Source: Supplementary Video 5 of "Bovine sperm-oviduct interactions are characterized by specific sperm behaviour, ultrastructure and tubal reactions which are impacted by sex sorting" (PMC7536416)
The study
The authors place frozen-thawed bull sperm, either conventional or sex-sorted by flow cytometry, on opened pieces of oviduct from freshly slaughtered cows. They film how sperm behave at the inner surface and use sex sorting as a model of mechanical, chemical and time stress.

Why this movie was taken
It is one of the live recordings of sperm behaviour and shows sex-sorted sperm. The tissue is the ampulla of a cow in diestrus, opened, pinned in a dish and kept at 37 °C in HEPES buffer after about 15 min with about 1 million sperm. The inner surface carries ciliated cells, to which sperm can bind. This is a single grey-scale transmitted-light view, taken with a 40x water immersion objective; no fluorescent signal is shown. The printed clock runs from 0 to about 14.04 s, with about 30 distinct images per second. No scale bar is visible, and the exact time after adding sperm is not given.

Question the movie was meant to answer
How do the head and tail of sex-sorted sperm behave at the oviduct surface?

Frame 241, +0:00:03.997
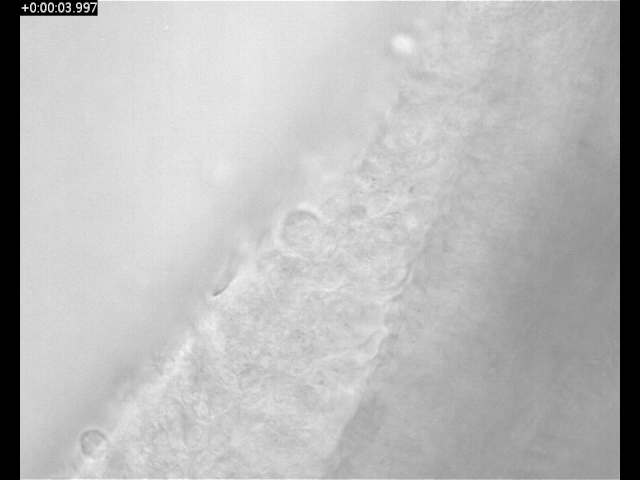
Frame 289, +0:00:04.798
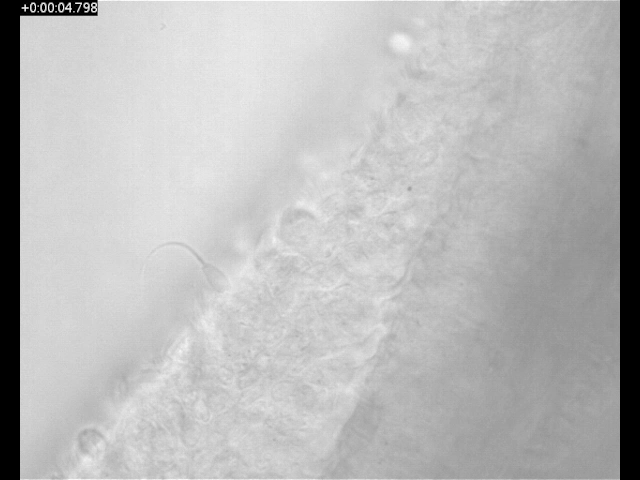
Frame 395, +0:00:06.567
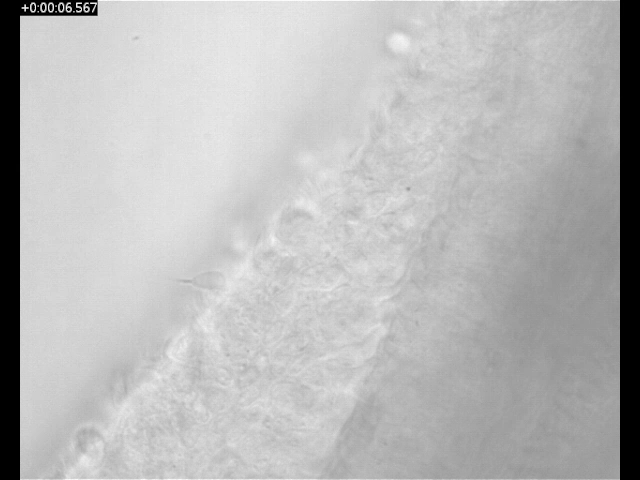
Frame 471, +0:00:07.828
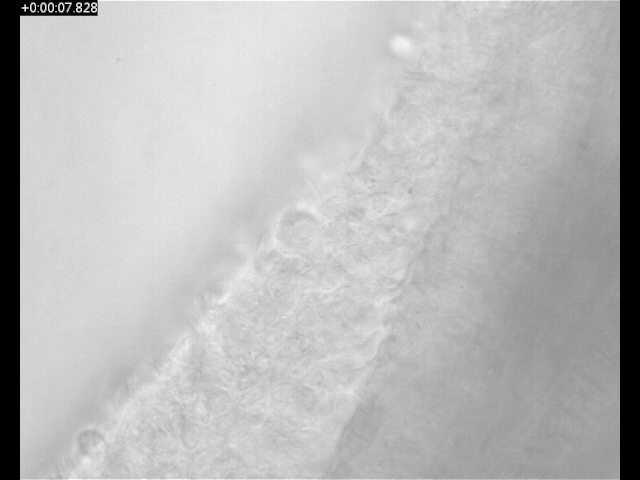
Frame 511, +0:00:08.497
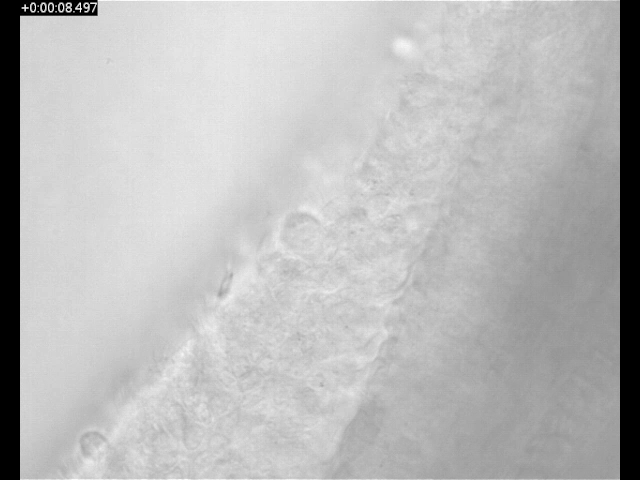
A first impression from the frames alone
The tethered sperm circles its head contact in a repeated order, one round taking about 2 to 2.6 s and many tail beats. Seen: the head leans along the fold, passes end-on, stands out into the lumen edge-on (about 4.53, 6.33 and 8.9 s), rolls face-on, then leans back. Its front stays within about a head length of the same cilia. Known: bull sperm bind oviduct cilia by the head, and the background predicts binding but not ordered circling. Inference: going out edge-on and returning face-on fits a cone-like precession with coupled roll on a small, compliant contact, not a hinge. Such a swivel could dissipate tail torque and prolong attachment, or show a bond with few contact points. Only three outward swings are seen, so regularity is provisional.

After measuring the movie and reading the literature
Bound sperm sweeps around its attached head, irregularly
One sex-sorted bull sperm held by its head at the oviduct surface swings around its attachment while its flat head turns over; two full rounds look alike, but no regular period could be shown, and the paper already presents this cell as its example of 360° rotation.

In this video one sex-sorted bull sperm is attached by the front of its head to the ciliary fringe of a cow oviduct fold. The first reader said it circles its contact in a repeated order, one round per 2 to 2.6 s.

The tests that the rhythm and cone need did not succeed. Head darkness shows no significant period (p = 0.30 within 3.6-9.1 s, 0.76 over the movie), and the difference between outward and return passes is borderline (p = 0.051 in two rounds, 0.099 with all labelled passes). A dark return-like pass and a pale outward pass after 10 s go against it. Power is low. Depth imaging and blocking the tail or cilia, needed for mechanism, cannot be done here.

What is seen is still clear. The sperm stays held while its neck and tail sweep through a wide range of directions. The head lies along the fold, passes end-on, stands out edge-on, turns face-on and comes back. This order is complete in two rounds, with a third start; edge-on poses at 4.53 and 6.33 s are about 44 grey levels dark against noise of 1.1, while that near 8.9 s is weaker. Intervals between outward swings by eye are about 1.0, 1.8 and 2.6 s. After 9.3 s the course changes. Drift, repeated frames and refocusing are too small to explain it. The beat rate and handedness remain unknown.

No repeated circling was found in the other movies. Of four sperm analysed, the two in Video 3 and one in Video 7 keep one direction; the 'lagging' sex-sorted sperm of Video 4 makes a single half swing without return.

The best reading is that an asymmetric, three-dimensional tail beat irregularly turns a cell held by a compliant contact. This is inferred. Ciliary pushing remains possible: ciliary beating is faster with sexed sperm at 15 min, and sexed heads are described as not embraced by cilia. Head-tethered human sperm revolve at 0 to 0.5 Hz and tethered mouse sperm spin and reverse when they roll. Torque dissipation, longer attachment and bond number are untested.

The authors made this video for the behaviour. They report 360° rotation of head and tail in sex-sorted sperm from three bulls, never in conventional sperm, title the movie so, and circle this sperm in Fig. 1d. Only the timing and pose order of one cell are added, so the finding is mainly in the source paper and of modest interest.

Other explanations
1. Cilia push the head round, alone or with the tail (about 0.25). For: the head front moves about 20 px on a ciliary tuft, and the paper's plot shows higher ciliary beat frequency with sexed sperm at 15 min. Against: bound sperm in Videos 3 and 7 do not circle at a ciliated margin, though their ciliary beating was not measured. Not excluded.
2. Irregular rocking with roll rather than a closed loop (geometry, compatible with either driver; about 0.45). For: projection goes left to up-right and back, no period, borderline asymmetry. Against: outward dark and sharp, return pale and blurred in 2 of 2 full rounds.
3. Repeated release and rebinding (about 0.1). For: contact shifts up to about a head length; in mouse a brief release permits roll. Against: no escape seen in checks.
4. Focus, drift or frame artefact (under 0.05). Against: checks.
5. Ordinary hyperactivation: Methods include head rotation in that class, so this cell may differ in degree; Video 7's hyperactive sperm did not circle.
6. Sorting damage: the scanning EM figure shows bent tails, deformed heads and heads not embraced by cilia after sorting. It could alter beat symmetry or loosen the bond; not tested in this cell.

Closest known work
Nearest: PMC7536416 (source, passages opened): same cell, reported as 360° head and tail rotation; no kinetics. Left as new: only timing, its irregularity, and the pose order in 2 rounds of 1 cell. PMC5680276 (passages opened): human sperm tethered by the head to glass revolve at 0-0.5 Hz with varying speed; same slow circling, but planar, on glass, rolling prevented. PMC4354980 (passages opened): loosely tethered mouse sperm spin about the attachment, direction set by head side, reversing after roll; on a chamber surface, attachment prevents rolling. PMC4832340 (passages opened): bovine ampulla, bound sperm scored motile or immotile; returned passages do not describe rotation. Search results only: PMC10729817, PMC6023239 (rotation of free sperm), PMC8544518, PMC6659645 (bovine oviduct).

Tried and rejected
Regular period: tested with AR(1) surrogates, not found (p 0.30 in 3.6-9.1 s; 0.76 in 2.3-14 s). With only about three rounds the test has little power, and no positive control with a known period was run, so this is 'not shown' rather than 'excluded'. Out/return asymmetry: circular-shift test, p 0.051 (two rounds) and 0.099 (all labelled passes); treated as unproven. One constant order over the movie: rejected after 9.3 s. Handedness: not determinable without depth. Automatic head-axis tracking: jumped to debris before 2 s and at pale poses, so axis and aspect ratio were not used. Darkness also carries some tracking error at pale poses. First view with gain 1.5 saturated, discarded. Beat count: weak bump, possible aliasing.

